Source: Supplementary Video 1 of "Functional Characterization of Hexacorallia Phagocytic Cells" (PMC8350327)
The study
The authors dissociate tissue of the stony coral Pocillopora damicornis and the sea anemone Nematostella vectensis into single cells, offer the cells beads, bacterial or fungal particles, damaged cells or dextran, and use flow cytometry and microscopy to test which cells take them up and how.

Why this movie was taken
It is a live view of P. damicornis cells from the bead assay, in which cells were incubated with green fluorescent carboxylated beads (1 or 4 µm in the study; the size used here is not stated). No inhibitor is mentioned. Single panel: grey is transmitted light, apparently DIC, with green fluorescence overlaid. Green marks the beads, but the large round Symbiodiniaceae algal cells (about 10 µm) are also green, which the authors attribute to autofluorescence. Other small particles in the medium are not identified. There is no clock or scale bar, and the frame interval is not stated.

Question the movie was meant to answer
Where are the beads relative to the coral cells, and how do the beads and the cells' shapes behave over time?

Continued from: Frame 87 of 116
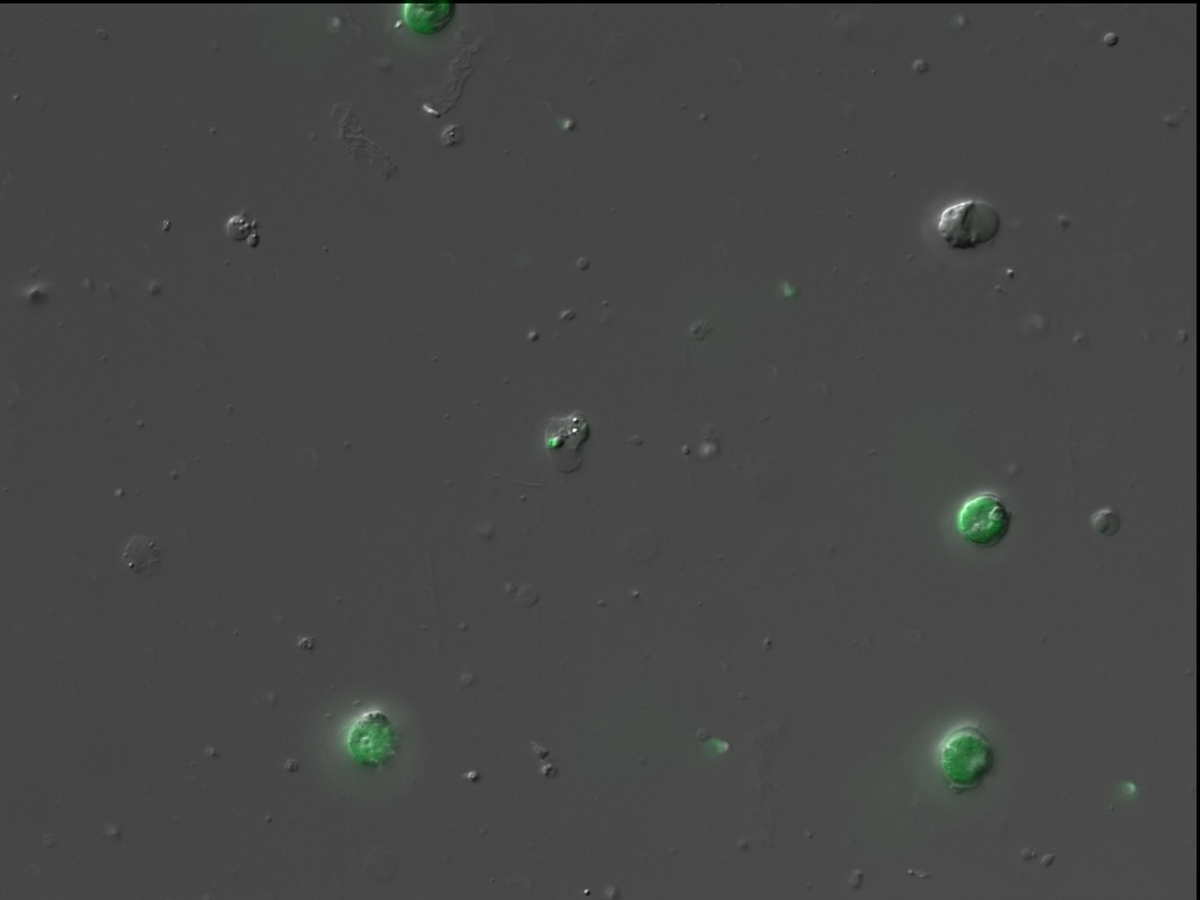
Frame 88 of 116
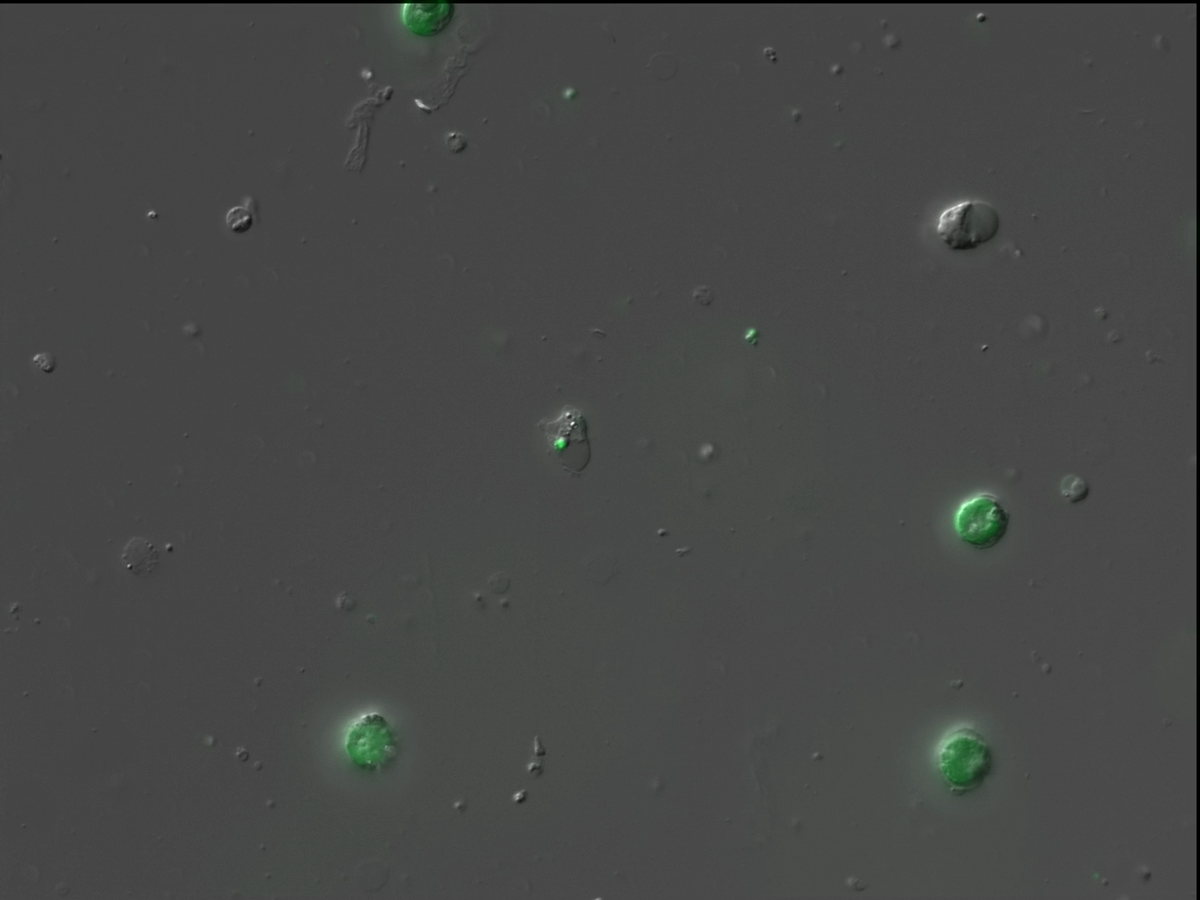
The bead-carrying cell is back in its starting shape, now seen at a markedly different depth. The debris strands and many loose particles return to their places from frames 1, 30 and 59, and the cell's place and the slant of its bead pair return with them, so the large lobe and frayed margin did not spread in a single step. The algae are blurred while the lobe's edge and the lower bead are at their sharpest, so this plane probably lies lower, close to the glass.

Here the lobe is smooth, almost empty and sharply bounded from the granules, with a short ragged fringe at its tip. A frayed, pointed margin projects from the opposite side of the body. Both are probably thin sheets touching the glass, the fringe and points being attachments or small ruffles; a bleb or vacuole is possible for the lobe from this frame alone.

The lower bead is compact at the body's edge beside the lobe, at or near the level of these thin margins. The upper bead leaves only a faint, broad haze beside the refractile granules, as expected for a bead lying higher in or on the cell. Both are therefore still present. No bead joins the cell, and one near the glass is no easier to place inside or outside the membrane.

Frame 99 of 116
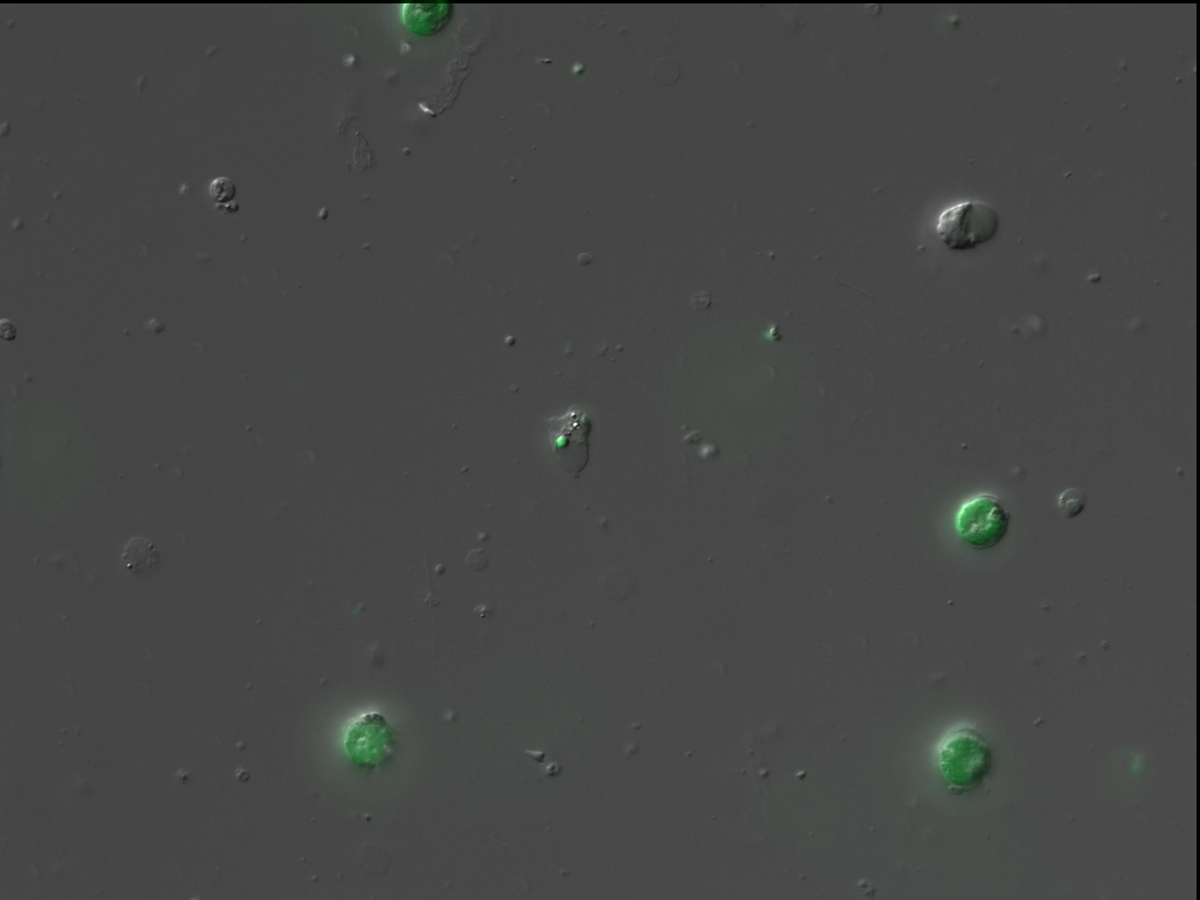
The bead-carrying cell draws its large round lobe into a taper, with one nearly straight flank ending in a fine tip close to where the fringe was. The same narrowing occurs at the three other depths over the same period, so neither tilt nor focus can account for it. The tip is probably an adhesion that holds while the edge between attachments retracts under cortical tension. A bleb or vacuole would tend to stay rounded, so this favours a lamella. The frayed margin on the opposite side persists at this depth, probably as a second attachment, and the body moves only 1–2 µm out and back while the bead pair turns by about 20° and partly returns.

The lower bead stays at the body's edge and does not follow the retracting lobe. The upper bead remains as a faint haze beside the granules, out of focus, and keeps its spacing from the lower one. Two beads are thus still carried, and engulfment is still unproven.

Free bead-bearing particles tumble through focus without being captured. The algae stay in place and unchanged, though blurred at this depth.

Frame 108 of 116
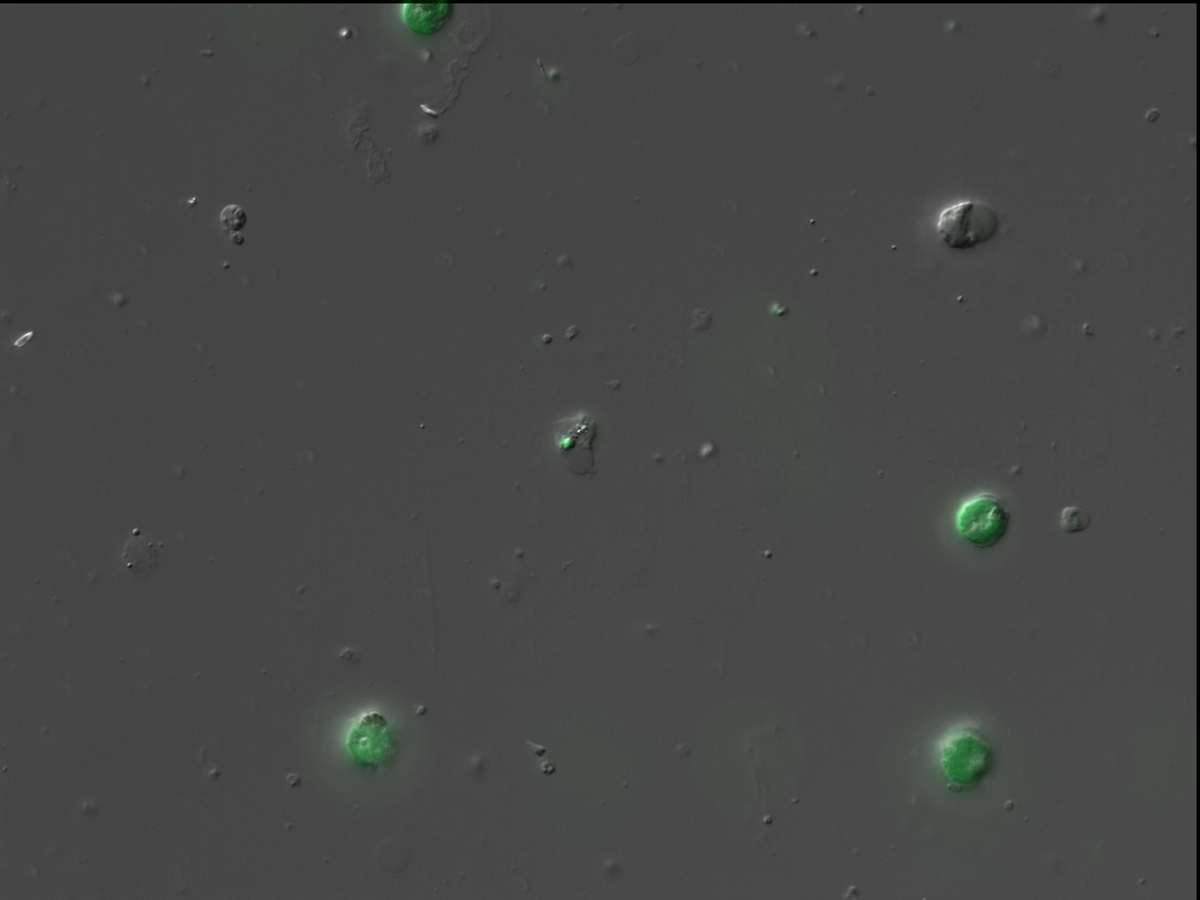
The bead-carrying cell swings toward its upper-bead side and part of the way back as its lobe broadens from a taper into a blunt end with a foot at one corner. The loose particles show that this is the same swing already seen at three other depths, so the cell makes it once. At this depth the lobe's edge is drawn out to the foot, and the body moves about 2 µm toward that side before easing back. An adhesion at the foot that bears tension while actin fills the edge beside it would explain both. The frayed margin on the opposite side persists as fine points, consistent with a second attachment that limits travel.

The granular body and lower bead shift together, while the nearest algae stay almost fixed. The bead remains at the body's edge and never enters the lobe, so it is firmly retained, but whether inside or on the surface is still unclear. The upper bead's out-of-focus haze moves with it.

Bead-bearing particles nearby, one beside a thin thread, jiggle and change focus without being captured.

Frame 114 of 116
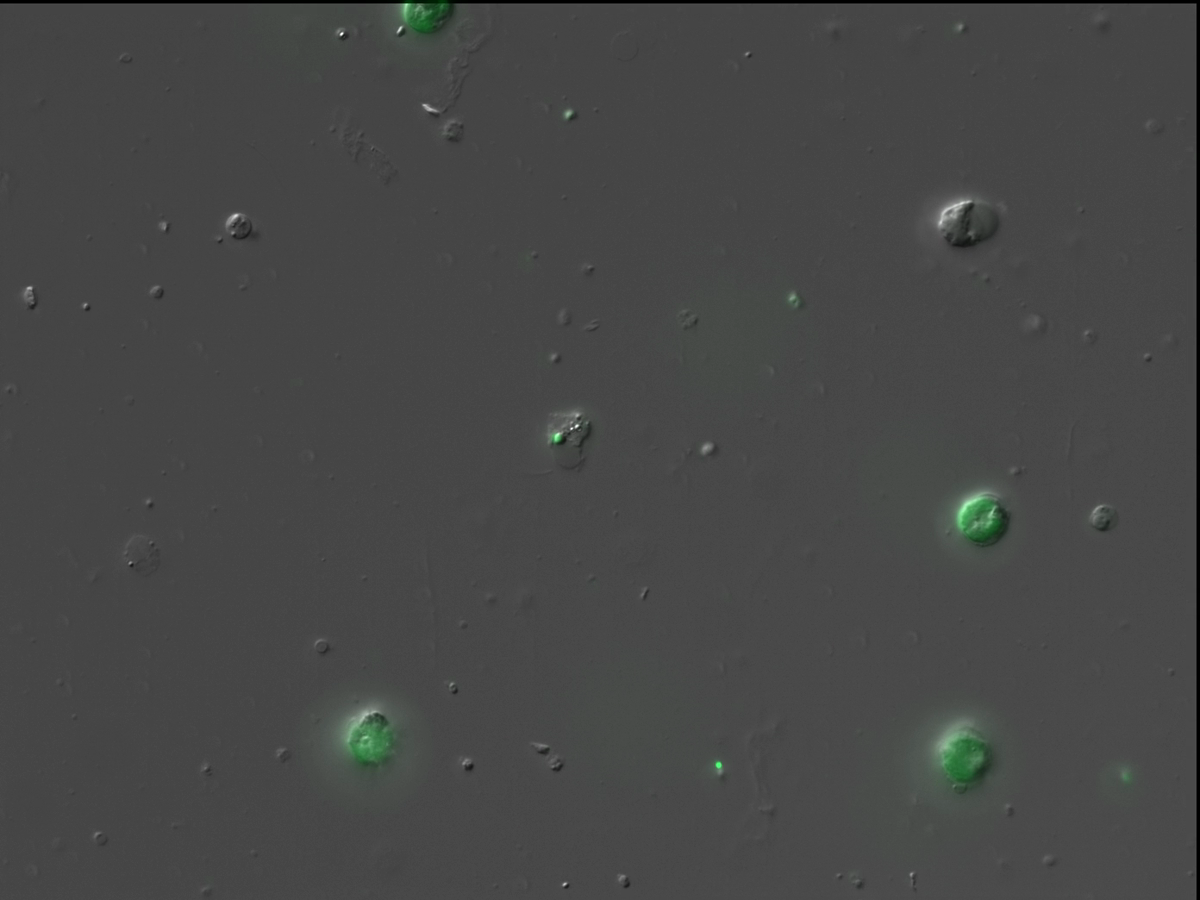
The bead-carrying cell shifts its weight from the clear lobe to the opposite margin. The lobe keeps its straight flank and small foot until frame 111. The foot then turns into a ragged spur beside the flank, the lobe becomes short and rounded, and the frayed margin beyond the granular body fills out into a broader, squarer sheet. The body and lower bead move about 2 µm toward the lower-bead side, with the algae fixed, so the cell itself is moving. Release of the foot, with actin-driven spreading at the other attachment, would explain all three changes as one small crawling step. The foot's release and the return swing also appear at the other depths over the same period, so tilt is not needed to explain them, although this plane makes the lobe look fainter.

The spread margin now extends past the lower bead, so the bead lies further within the cell's outline. That could be membrane spreading above or below it and does not prove engulfment. The upper bead persists only as a faint haze out of focus.

A free bead sharpens from a blur well away from the cell, and none is captured.

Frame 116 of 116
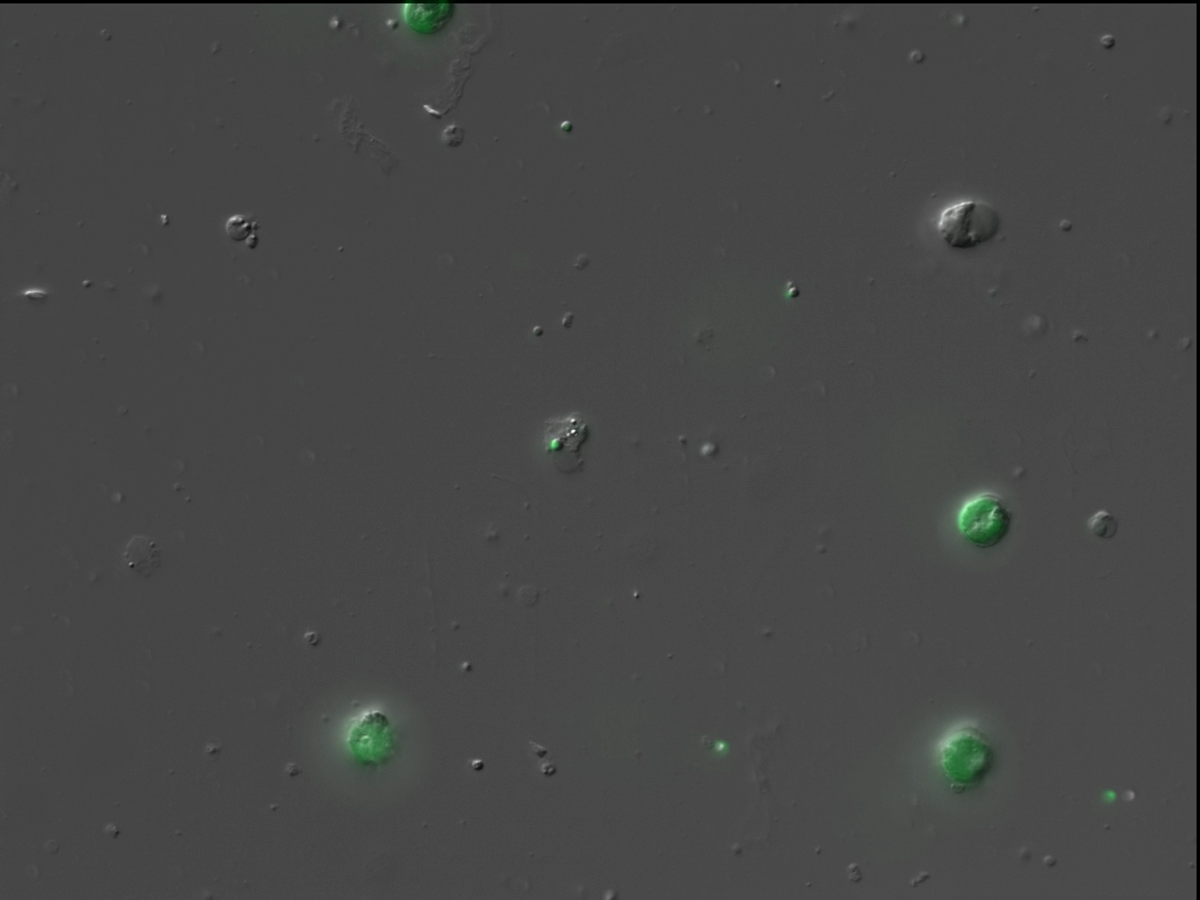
The bead-carrying cell has nearly settled by the end of the movie. Its lower bead moves by no more than about 1 µm, and the same moments at the other depths show a similar or smaller shift, so continued creeping is not established. The clear lobe stays short and rounded, with the ragged spur beside its flank. The opposite margin looks less square and more ragged. Partial retraction of that sheet is possible, but its outline is thin enough for a slight focus change to produce this.

Refractile granules form a slanting row from near the lower bead. The upper bead is still present as a faint, broad haze, so both beads have stayed with the cell through its reshaping. No capture was seen, and engulfment remains unproven.

Loose bead signals separate from transmitted-light particles by varying distances and directions. Some earlier “two-part particles” may therefore have been single beads moving between sequential exposures, rather than beads stuck to debris.

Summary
A single dissociated *Pocillopora* cell, probably a phagocyte, keeps its bead cargo while it reshapes once. The file is not one continuous sequence. Loose particles return to the same places every 29 frames, so frames 1–29, 30–58, 59–87 and 88–116 are probably the same 29 time points recorded in four focal series (the first three start at nearly the same focus). The abrupt changes at 30, 59 and 88 are returns to the start, not cell responses. No clock is given, so times are frame numbers.

At the start the cell already carries two bead signals in a granular body beside a thin, clear lobe. The lobe lengthens and tapers to a small foot, broadens into a blunt edge with the foot at its corner, then loses the foot and rounds up (frames 1, 13, 19, 25). The body swings about 4 µm toward the foot (taking the algae as 10 µm across) and returns as the foot lets go, while the opposite margin spreads. This probably reflects actin-driven spreading and retraction between changing adhesions; because it is seen at several depths, tilt or defocus is a poor explanation. The net displacement is about 1 µm. The algae stay in place and their altered interiors are focus differences.

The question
The movie answers this partly. Two bead signals stay with one coral cell at every time point, at nearly constant spacing, and move and turn with its body. Their depths differ: the upper bead is sharp in most of the first series and a faint haze in the last, while the lower one is blurred in the first and sharp in the last, at about the level of the lobe's edge. Neither bead is lost. Free beads drift through focus and none is captured. The movie does not establish that the beads are inside: without a membrane marker, these depths fit engulfment or firm binding to the upper or lower surface. Adherent and internalised particles are hard to separate by conventional fluorescence microscopy [PMC13295431]. One cell also cannot show how common this behaviour is.

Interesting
First, the foot, the lobe and the body move in order: the body swings toward the foot while it is held, then back as it releases. I am confident of the order, less of the cause. Adhesion and actin labelling, with an Arp2/3 or myosin inhibitor, would test it.

Second, granules and both beads stay out of the lobe. An organelle-poor actin sheet would exclude internal beads, but rearward actin flow also carries surface-bound objects from a cell's edge toward its nucleus [PMC5299216]. Confidence in the pattern is high, in its meaning low. Finer z-stacks with a membrane dye, an outside-only quencher and a lysosome marker would decide.

Third, the lower signal carries about three times or more the light of the upper one. It may be a small cluster or a brighter bead, though display saturation limits the comparison. Confidence is low. Unsaturated stacks with single-bead calibration would test this.

